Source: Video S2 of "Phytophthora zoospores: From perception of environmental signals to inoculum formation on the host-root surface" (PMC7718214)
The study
A review of how soil, microbes and host plants influence zoospores, the single-celled, wall-less swimming spores of Phytophthora plant pathogens. Each has two flagella, one directed forward and one backward.

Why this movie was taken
It illustrates zoospores in a soil-like setting, and the use of cellular probes to follow them. It appears to match a figure panel showing a sand grain with zoospores loaded for 10 min with 1 µM BCECF-AM, a fluorescent dye that stains the cytoplasm. Zoospores are the small bright objects; the large dark central area is presumably the sand grain. The species is not stated for this movie, but is probably P. parasitica, used in related panels. Single greyscale fluorescence view; no treatment is mentioned. The printed clock runs from 0.0 to 4.9 s. Scale bar 500 µm.

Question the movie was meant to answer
How are zoospores distributed, and how do they move, in the space around a soil particle?

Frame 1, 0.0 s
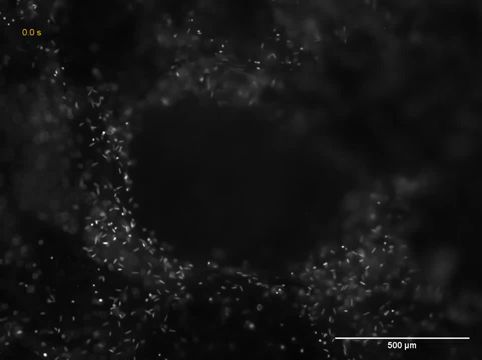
Phytophthora zoospores are swimming through the water-filled space around what is presumably a sand grain, a dark body roughly 0.8 mm across that confines them to the surrounding pores. Each zoospore is a wall-less cell that lives on stored reserves. In P. parasitica, the forward flagellum, which carries stiff hairs, is the main motor; the cell turns when the rear flagellum briefly stops and the front one changes its beat, so the rear one does not act as a rudder (PMC9068220). The cell must reach a root before it sheds its flagella and encysts. BCECF-AM enters cells and is trapped once cytoplasmic esterases cleave it, so the signal marks intact, metabolically active cells; the flagella are not seen.

The population is already dispersed but uneven: zoospores crowd along the left flank and lower margins of the grain, a smaller group lies above it, and none is in focus at upper right, where blurred haze may hide cells at other depths. Many appear as streaks of about 12–20 µm, longer than the 9 µm body of P. parasitica (PMC9068220), and a few are bent, so these cells probably swam and turned during the exposure. Compact spots could be cysts, pausing cells or cells swimming along the viewing axis. Streak directions look mixed, giving no sign of a shared current or heading. The following seconds will test whether the cells swim freely, follow the grain surface or settle.

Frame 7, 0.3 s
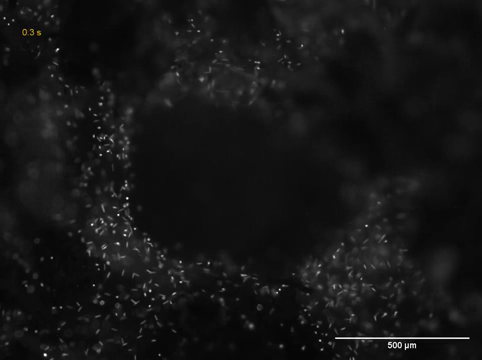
The zoospores are swimming actively and independently. From one 0.1 s frame to the next, each swimmer advances by about its own streak length, so individuals can be followed: those tracked over this interval move at a median of about 100 µm/s, and the fastest near 200 µm/s. The crowded zones along the left flank and lower margins hardly change while cells move through them. The swimmers share no mean heading, and dozens of compact spots and a small ring below the grain stay exactly where they were, so neither a bulk current nor stage drift explains the motion. Each swimmer is probably pulled by its own beating flagella. P. parasitica runs at about 177 µm/s in open water and slows when it turns (PMC9068220), which fits this range.

The stationary objects may be cysts or attached cells, although dye-retaining debris is possible. One bright spot at lower left spreads within 0.2 s into a dim disc with little sideways displacement, so this cell probably moved out of the focal plane. The fixed ring looks much like such a disc and may be a stationary cell lying out of focus. Neighbouring swimmers give no sign yet of collective attraction to the grain or of mass settlement.

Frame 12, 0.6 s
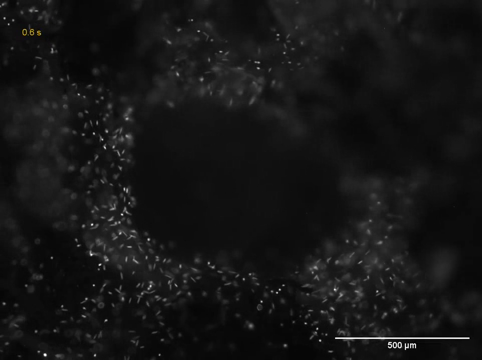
The zoospores keep swimming and mixing within the pores, and none of the crowded zones disperses or condenses. Cells followed from the start to this point swim at a median of about 120 µm/s across the view, with half between roughly 70 and 170 µm/s; this is a minimum, since travel in depth is not seen. Along the grain's left flank, streaks at many angles change place at every step, yet the band keeps its outline and the grain interior stays empty of sharp cells. The grain therefore acts as a solid barrier that cells swim beside, and the headings near it remain mixed.

Beyond the band, away from the grain, soft discs are probably cells above or below focus, so its apparent crowding may partly reflect where the focal plane cuts the pore. The ring and compact spots below the grain remain fixed, consistent with cysts or attached cells. Their number does not clearly rise, so there is still no sign of mass encystment.

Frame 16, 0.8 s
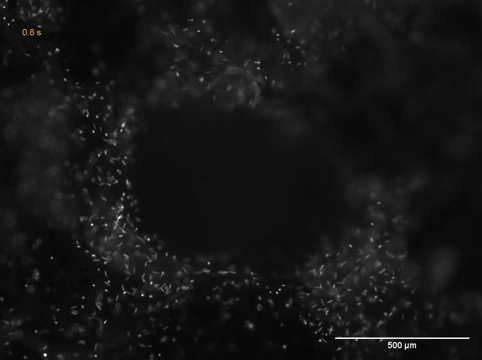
The zoospores keep swimming at the same pace, and some cells stay put while their neighbours move past. A compact spot at the grain's lower-left edge and another in the left-flank band hold position, while the streaks around them are replaced within about 0.1 s. These two spots are probably attached cells or cysts, since a swimmer would have moved a body length or more, though dye-retaining debris is possible. They were already in place at 0.6 s, so they show no new settling.

Along the lower margin, a few streaks now lie nearly parallel to the grain, probably because cells there are swimming along the surface or through a narrow gap. This is the first hint of local guidance, but it involves too few cells to separate from chance, and headings elsewhere remain mixed. On the lower left flank, several streaks cross in a tight knot, most simply explained by cells overlapping at different depths. The wider band does not contract toward it, so nothing indicates aggregation.

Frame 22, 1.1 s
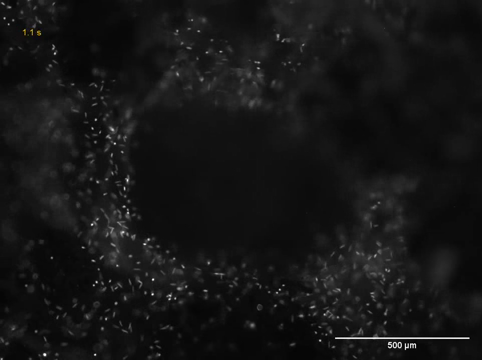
The knot of zoospores on the grain's lower left flank loosens as its members swim apart, which supports the earlier reading of cells crossing at different depths and gives no sign of aggregation or adhesion. Its crossing streaks are replaced by others spread over a wider patch within about 0.2 s, while the band around them keeps its density. Cells probably enter and leave this pore space at similar rates, so the crowding persists without any individual staying put.

The hint of surface guidance along the lower margin does not strengthen: one or two streaks still lie parallel to the grain, but the aligned row has broken up among other headings. Chance or brief contact with the surface explains it as well as sustained wall-following.

The compact spots at the lower-left edge and within the band remain fixed as neighbours pass, making brief pauses less likely and attached cells or cysts more likely, though debris remains possible. No wave of settling is visible.

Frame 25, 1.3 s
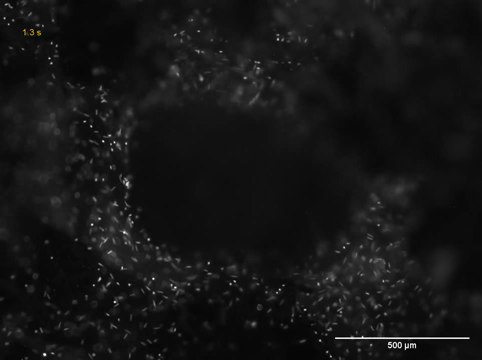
Zoospores converge briefly on one point of the grain's left edge while the rest of the population keeps mixing. By 1.2 s, a loose column of streaks there has become a tight group of several cells, and it is still present, reshuffled, at 1.3 s. Unlike the earlier knot, this one lies directly against the barrier, so some of its swimmers may be meeting the surface and turning there, perhaps at a recess in the grain. Overlap at different depths is still a simple alternative, and 0.1 s is too short to show adhesion or attraction.

Just below the group, short and bent streaks follow the edge in a chain, modestly reviving the idea of surface guidance, though headings remain mixed farther out. The spot in the left-flank band and the one at the lower-left edge stay fixed, still favouring cysts or attached cells. The crowded zones keep their outlines, with no wider gathering toward the group.

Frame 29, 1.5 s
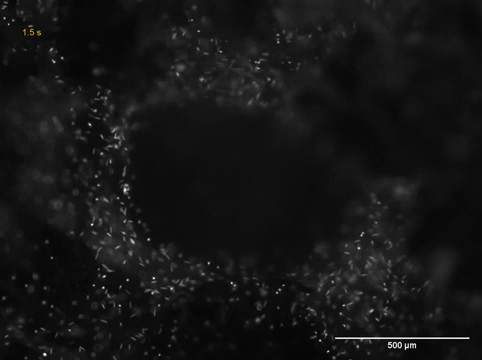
A resting zoospore below the grain starts to swim. Its bright, slightly blurred body had stayed in place since the start of the movie, apart from a slight shift from about 1.1 s; by 1.3 s it has shifted by about a body length, and by 1.5 s it lies roughly 30 µm away, heading up toward the grain's lower right margin. A dim disc beside its old place and the ring nearby do not move, so neither stage drift nor a current carried it. Stillness for more than a second therefore did not mark this cell as a cyst; it was probably paused or loosely held with its flagella intact.

On the grain's left edge, the tight group persists around one especially bright cell. That cell creeps steadily down the edge, about 35 µm from 1.2 to 1.5 s, while fainter streaks beside it come and go; just above it, a long streak lies parallel to the edge. The group is thus probably one slow zoospore moving along the surface with faster cells passing, at the same or other depths, and nearby cells show no convergence that would suggest chemical attraction.

Lower on the left flank, several swimmers line up along the grain at 1.4 s, then partly spread out and mix headings by 1.5 s, so surface guidance there looks brief.

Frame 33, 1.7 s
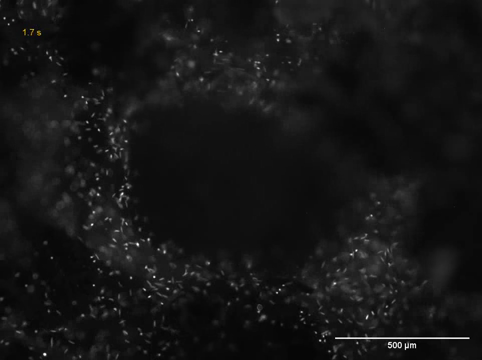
The zoospore group at the grain's left edge loosens around its slow bright member, which keeps going along the surface. At 1.6 s the group stretches along the edge, with a short chain of swimmers trailing below it; by 1.7 s it has opened into a looser patch of separate streaks at many angles. The bright cell itself moves only about 15–20 µm farther down the edge in 0.2 s. It has not attached, and is probably skimming the surface at reduced speed, while some overlap in depth likely added to the crowding. The chain breaks up within 0.1 s, so surface guidance of the other cells still looks short-lived.

Below the grain, the zoospore that left its resting place sharpens and brightens at 1.6 s and swims on toward the lower right margin, so it has probably risen or dropped into the focal plane as well as moved sideways.

Lower on the flank, a bright streak gives way to a compact spot that shifts only about 15 µm in 0.2 s. This may be one zoospore slowing or turning, perhaps toward the viewing axis, though a replacement cannot be excluded. The previously fixed spots stay fixed, with no clear new settling.

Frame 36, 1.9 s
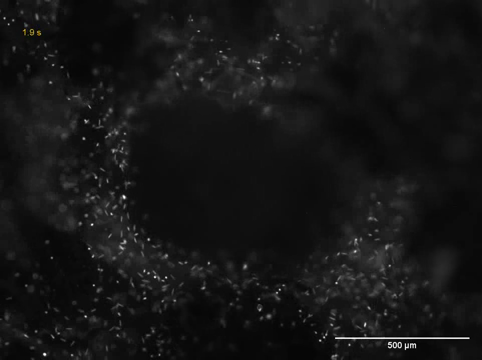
The zoospore group at the grain's left edge breaks up almost completely, so it was a passing gathering and not the start of a settled cluster. By 1.8 s most of its streaks have gone, and by 1.9 s one bright compact cell stands out at the edge. It is probably the same slow cell that was at the heart of the group, since a bright spot advances in steps of a few micrometres down the edge, 10–15 µm between 1.7 and 1.9 s. That is too slow for steady swimming across the view, but the spot never stays put as a cyst would.

Just below, several steep streaks lie roughly along the grain edge at 1.8 and 1.9 s, possibly cells moving along the surface. This again favours brief guidance.

Lower on the flank, the compact spot suspected of slowing has given way to streaks, so it did not settle there. Below the grain, the recently started cell continues on its heading at about 100 µm/s. The long-fixed spots remain, and the crowded zones keep their outlines.

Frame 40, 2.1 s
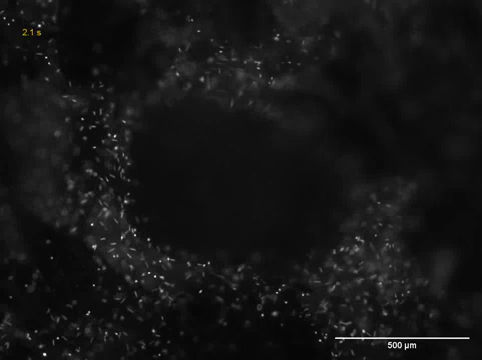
A zoospore turns sharply at the outer side of the lower left-flank corridor, away from the grain. A bright cell at 1.9 s leaves a hooked streak at 2.0 s, its two arms nearly at right angles, and by 2.1 s a compact bright spot lies within about 20 µm. The positions join up from frame to frame, so this is most simply one cell that swung round and then slowed or pointed along the viewing axis. The corridor darkens abruptly here, so the cell may have met another particle, but P. parasitica also turns spontaneously, about once a second in open water (PMC9068220).

At the grain's left edge, the slow bright cell is joined by several streaks at 2.0 s, then stands nearly alone and dimmer at 2.1 s, about 15 µm farther down the edge than at 1.9 s. It is still creeping along the surface and not encysting.

Beneath the grain's lower left, another bright compact cell that swam steadily during the first second now barely advances, about 10 µm/s, among fast neighbours. It may be a zoospore coming to rest, though steep travel in depth or a gentle hold at a surface would look similar. Elsewhere mixing continues without mass settlement.

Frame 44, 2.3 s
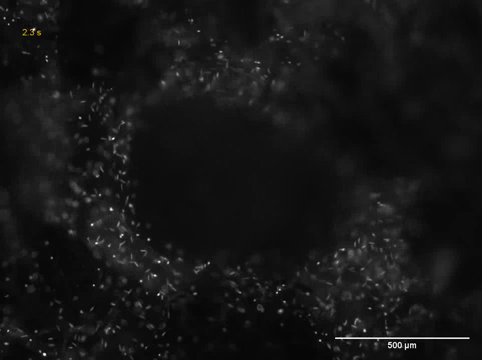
Zoospores briefly line up along the grain's lower left flank, then separate. At 2.2 s their streaks form a jagged, nearly end-to-end chain about 80–100 µm long beside the edge. By 2.3 s it has broken into shorter streaks at mixed angles. This again suggests most cells skim the surface only briefly, though overlapping paths could produce part of the chain. The slow cell that has crept down the left edge is probably one member of it: a bright compact cell reappears at 2.3 s about 25 µm farther on, still against the grain.

Farther down the corridor, several V-shaped or hooked streaks appear at 2.2 and 2.3 s, some well away from the grain. If each is one cell, zoospores are turning sharply within a single exposure, even without touching the grain.

At the corridor's outer side, the cell that turned at 2.0 s stays within about 15 µm, partly hidden by a defocused neighbour at 2.2 s and compact again at 2.3 s. It is pausing after its turn, too briefly so far to count as settled. Single spots elsewhere remain in place, still consistent with cysts or attached cells, and the crowded zones keep their outlines.

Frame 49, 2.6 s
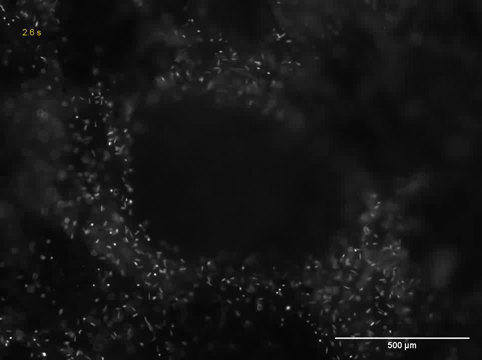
Zoospores pause and turn without settling, and the crowded zones persist because cells keep exchanging within them. At the outer side of the lower left-flank corridor, the cell that hooked round at 2.0 s holds its place until about 2.5 s, then stretches into a streak and begins to leave at 2.6 s. A stop of about half a second is close to the mean of 0.37 s measured for P. parasitica turns (PMC9068220), so such a hold cannot by itself identify a cyst. By contrast, isolated spots in the dark area outside the corridor stay fixed throughout, still consistent with cysts, attached cells or debris.

Beside the grain, a thin bent line roughly 50 µm long appears at 2.4–2.5 s and vanishes by 2.6 s. At the speeds seen here one cell could smear over only about 30 µm in a frame, so the line is probably cells end to end, and again any wall-following is brief. Nearby on the left edge, the slow bright cell halts within about 10 µm from 2.3 to 2.5 s and by 2.6 s has begun to move back up the edge, probably a turn at the surface. Higher on the left edge, streaks gather, which fits repeated surface encounters, although chance crowding remains possible.

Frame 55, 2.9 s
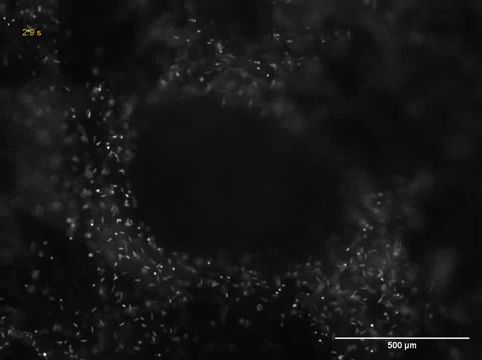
Zoospores appear to move in two ways at the same time: most swim past one another quickly, while a few bright, compact cells advance more slowly. On the grain's left edge, one such cell moves about 25 µm up the edge from 2.6 to 2.9 s, roughly 80 µm/s, as nearby streaks pass. It is probably the zoospore that crept down the same edge earlier and has now turned back, though crowding leaves its identity short of certain. It is moving throughout, so it is not an attached cyst.

Beneath the grain, the zoospore that left its resting place earlier keeps a nearly constant heading toward the lower right margin at about 90–100 µm/s, past the ring and a short row of spots that stay put.

At the outer side of the lower left-flank corridor, the cell that had paused after its sharp turn swims away at up to roughly 200 µm/s on a new heading by 2.9 s, completing a run, stop and run sequence. Midway down the left edge, streaks line up along the grain at 2.8 s and the line has largely broken by 2.9 s, again suggesting brief surface skimming. The crowded zones persist, with no wave of settling.

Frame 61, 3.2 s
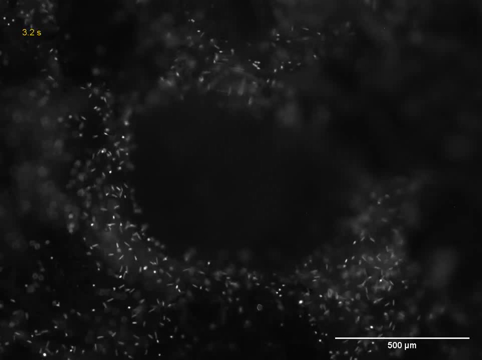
The zoospores keep turning over within the same crowded zones, and the slow cell at the grain's left edge leaves the surface. It continues up and away from the edge at 3.0 s, now slightly elongated, and by 3.1–3.2 s it is one of several ordinary streaks, moving at roughly 140 µm/s. A rough open loop of streaks at 3.1 s is gone by 3.2 s, so it is likelier several cells crossing than one cell circling. A zoospore can thus stay with the grain for a second or more, and then swim off at normal speed.

Midway down the left edge, a tight group of streaks at mixed angles appears at 3.2 s. It has not lasted long enough to tell surface encounters from overlap in depth.

Below the grain, the zoospore that started from rest reaches the lower margin and advances about 10 µm per 0.1 s on the same heading, with no pause. The ring and isolated compact spots remain fixed, with no clear increase, so most of the visible population still appears motile.

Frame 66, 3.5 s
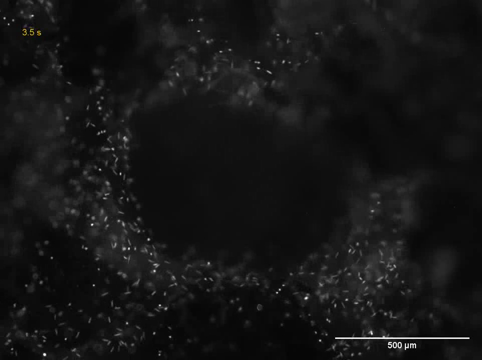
The zoospores keep exchanging within the same zones, and the possible hold-up at 3.2 s resolves into a passing event. The tight group midway down the grain's left edge thins at 3.3 s and is loose by 3.4 s, so it was more likely cells crossing, perhaps at different depths, than cells caught at the surface.

The bright cell at the lower margin swims on without a break, another 25 µm or so from 3.2 to 3.5 s on nearly the same heading. It has now kept one course for about two seconds, longer than the mean run of about one second in P. parasitica (PMC9068220), though well below the usual running speed. In the lower left-flank corridor, a compact spot appears at 3.3 s, stays put at 3.4 s and is replaced by a V-shaped streak at 3.5 s, probably a pause and turn that could pass for a cyst.

A few steep streaks follow the left edge at 3.4 and 3.5 s, again hinting at brief skimming. The long-fixed band spot and the ring stay in place.

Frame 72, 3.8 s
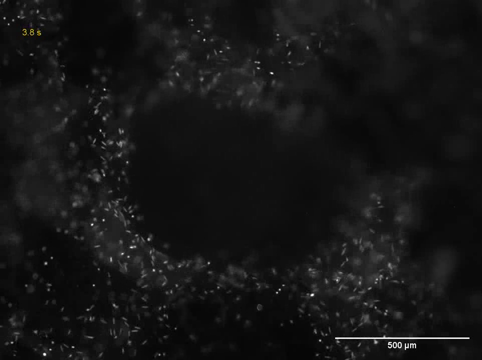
The zoospores' paths are three-dimensional, so cells moving through depth can be mistaken for cells that appear or settle. In the dark area outside the lower left-flank corridor, a dim, blurred cell sharpens and brightens between 3.5 and 3.8 s as it swims about 40 µm, so it is entering the focal plane while crossing the view. By 3.8 s it is a compact bright spot and has nearly stopped, probably to turn. An isolated spot just beside it stays fixed and equally sharp, so a focus shift cannot explain the change.

At the lower right margin, the slow zoospore that started from rest advances about 25 µm more in 0.3 s on the same heading.

Partway down the grain's left edge, streaks gather into a fan at mixed angles by 3.8 s. Earlier groups of streaks there dispersed, and this one is too new to separate surface encounters from chance crossing. The long-fixed band spot and the ring stay put, and the crowded zones persist with no wave of encystment.

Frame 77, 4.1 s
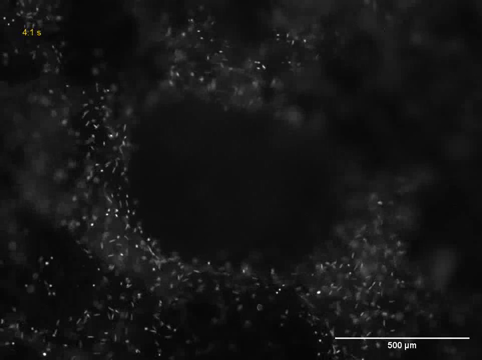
Zoospores cross at the grain's lower left edge and then separate, so the fan seen at 3.8 s was another passing encounter. Its streaks tighten into a star-like cluster, with cells at many angles around one point at 4.0 s. By 4.1 s only scattered compact spots remain there, with a few steep streaks along the edge above and beside them. With a life of about 0.2 s, this fits several cells crossing, perhaps at different depths, at least as well as cells held up at the surface.

At the lower right margin, the bright compact cell keeps creeping the same way, another 25 µm or so in 0.3 s. It is probably one slow swimmer moving at about 80 µm/s. Its sustained sharpness makes steep travel through depth less likely, so a reduced speed is a better explanation here.

Farther down the left edge, a bent line appears along the grain at 4.1 s, too new to show sustained wall-following. The ring stays fixed, and the crowded zones persist without mass settlement.

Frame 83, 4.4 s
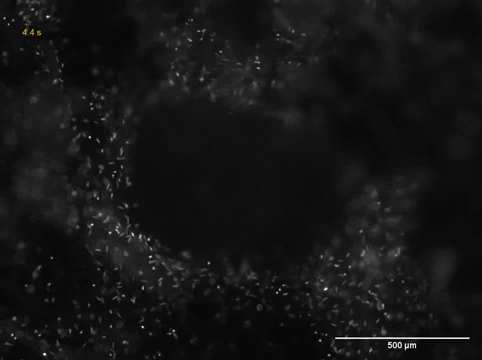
Zoospores turn and move through depth as well as across the pore. In the dark area outside the lower left-flank corridor, the cell that swam into focus by 3.8 s holds nearly still until 4.1 s, then becomes a streak and swims off at roughly a right angle to its approach, blurring as it goes; by 4.4 s it has moved 30–40 µm away from the corridor. The isolated spot beside it stays sharp and fixed. This is one zoospore swimming in, pausing for about 0.3 s, turning and leaving the focal plane, a run, stop and run sequence that rules out settling and needs no contact with the grain.

Along the grain's lower left edge, the bent line breaks into shifting streaks. By 4.3 s short streaks and compact cells form a row beside the surface, and by 4.4 s they are bunched and bent just above it. This again fits cells meeting the grain, turning and skimming briefly, though overlap in depth remains possible.

At the lower right margin, the slow swimmer advances another 25–30 µm on nearly the same heading, so it is still motile. The long-fixed band spot and the ring stay put.

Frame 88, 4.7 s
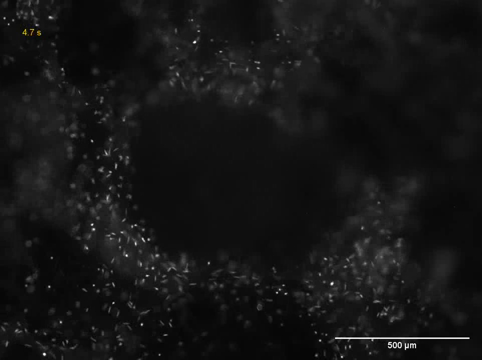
The zoospores bunched against the grain's lower left edge scatter within about 0.1 s and are spread at mixed angles by 4.7 s, so this was another short-lived surface encounter or crossing, with neither attachment nor lasting wall-following. Cells still leave the grain about as readily as they meet it.

In the adjoining corridor, a compact bright spot holds position from 4.4 to 4.6 s, and by 4.7 s only short streaks lie there. Another spot near the corridor's outer side does the same. Both were probably zoospores pausing, turning or pointing along the viewing axis before swimming on, since cysts would have stayed. By contrast, the long-fixed band spot, the isolated spot outside the corridor and the ring have not moved.

The slow swimmer at the lower right margin advances about 30 µm more on much the same heading, roughly 100 µm/s, so it remains motile. Higher on the left flank, streaks meet in a small star at 4.7 s, too new to distinguish contact from overlap in depth.

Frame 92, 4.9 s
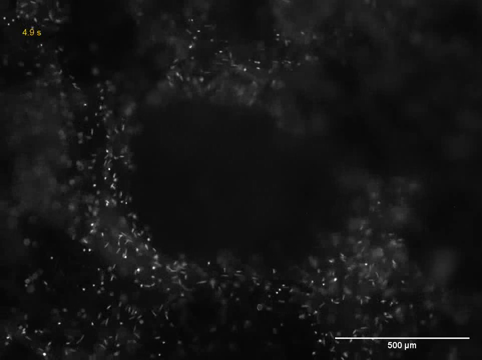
The zoospores end the movie as they began, swimming and turning within persistent crowded zones, still at a median of about 120 µm/s, with no visible wave of settling. The small star high on the left flank stays bunched at 4.8 s, then opens into a column beside the grain by 4.9 s, which favours brief crossing or surface contact over attachment. Lower in the corridor, separate streaks form a loop roughly 70 µm across at 4.8 s, and only its lower arc remains at 4.9 s. Several cells passing at different angles explain this better than one circling zoospore.

Outside the corridor, a compact bright spot gives way to a short streak by 4.8 s that then shifts slightly, probably a paused or end-on zoospore swimming off; an isolated, compact look therefore does not identify a cyst. The nearby isolated spot, the lower-left edge spot and the ring remain fixed, still consistent with cysts, attached cells or debris. Two corridor spots also hold for 0.2 s, too briefly to show encystment. The slow swimmer at the lower right advances about 20 µm, and the decelerated cell beneath the grain's lower left has all but stopped without yet being fixed. Over 4.9 s, the grain mainly limits where cells can swim; close to its surface, headings lean modestly along it, but most contacts are brief.

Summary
Phytophthora zoospores swim through the water-filled space around what is presumably a sand grain, each probably pulled mainly by its forward flagellum, which the dye does not reveal. BCECF trapped in the cytoplasm marks intact, metabolically active cells. From 0.0 to 4.9 s, zoospores crowd along the grain's left flank and lower margins, and the zones keep their outlines while cells move through them. Cells followed from frame to frame swim at a median of about 120 µm/s across the view, half of them between roughly 70 and 170 µm/s, with no shared heading.

At the grain's left edge, a group gathered from 1.2 to 1.6 s around one slow, bright cell, and scattered by 1.9 s. That cell crept about 100 µm down the edge by 2.3 s, paused, and probably then turned back and swam off by 3.2 s. Other clusters, such as those at 4.0 and 4.4 s, dispersed within a few tenths of a second, and many may be crossings at different depths. Some cells ran, stopped for 0.3–0.5 s, turned and swam off (2.0–2.9 s and 3.5–4.4 s). One cell below the grain rested for over a second, then started swimming at about 1.2–1.3 s. Dozens of spots and a ring stayed fixed, consistent with cysts, attached cells or debris. Their number did not rise, so no mass settlement was visible.

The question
The movie answers the question in large part. Zoospores are unevenly distributed around the grain, as the 0.0, 1.3, 2.3, 3.5 and 4.9 s frames all show: sharp cells fill the left and lower spaces, a smaller group lies above, and none is in focus at upper right. Haze and defocused discs mean the focal plane shapes part of this pattern.

Movement is fast, independent and multidirectional, with no shared current, and it combines runs with stops and turns, as known for P. parasitica in open water, where runs reach about 177 µm/s and stops average 0.37 s (PMC9068220). Within about 40 µm of the grain, headings lean modestly along its surface; farther away they are random with respect to it. A barrier alone would produce some of this alignment, so active wall-following is not shown. Individual paths can be followed for tenths of a second to a few seconds, but true densities, three-dimensional speeds and typical surface residence times remain unresolved because depth is unknown and identities are lost in dense patches. Without another particle, a root or open water for comparison, the grain's specific effect is untested.

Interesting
1. A zoospore that had been still since the start of the movie left its place below the grain at about 1.2–1.3 s, came into focus by 1.6 s, and swam roughly 0.3 mm on a nearly constant heading at about 95 µm/s until 4.9 s. Stillness for a second does not identify a cyst, and paused cells may be a hidden motile reserve. Confidence is high that it started and kept its course, and low about why it had stopped or why it swam slowly. Longer movies with flagellar imaging and a cell-wall stain would separate a pause from loose attachment or early encystment.

2. A bright cell beneath the grain's lower left swam at about 60 µm/s in the first second, then slowed to about 10 µm/s for the rest of the movie. It may be a zoospore coming to rest, the nearest thing here to settling. Confidence is high in the slowing across the view and low in the cause, because travel in depth is unseen. Following such cells for minutes with depth measurement would show whether they encyst.

3. One slow cell stayed against the grain's left edge for more than a second, moved along it, paused and probably turned back, while most neighbours left within tenths of a second. Slow cells may contact surfaces for longer. Confidence is moderate, because crowding could hide an exchange of cells. Fast three-dimensional tracking around grains of mapped shape, with inert beads of matching geometry, would test this.

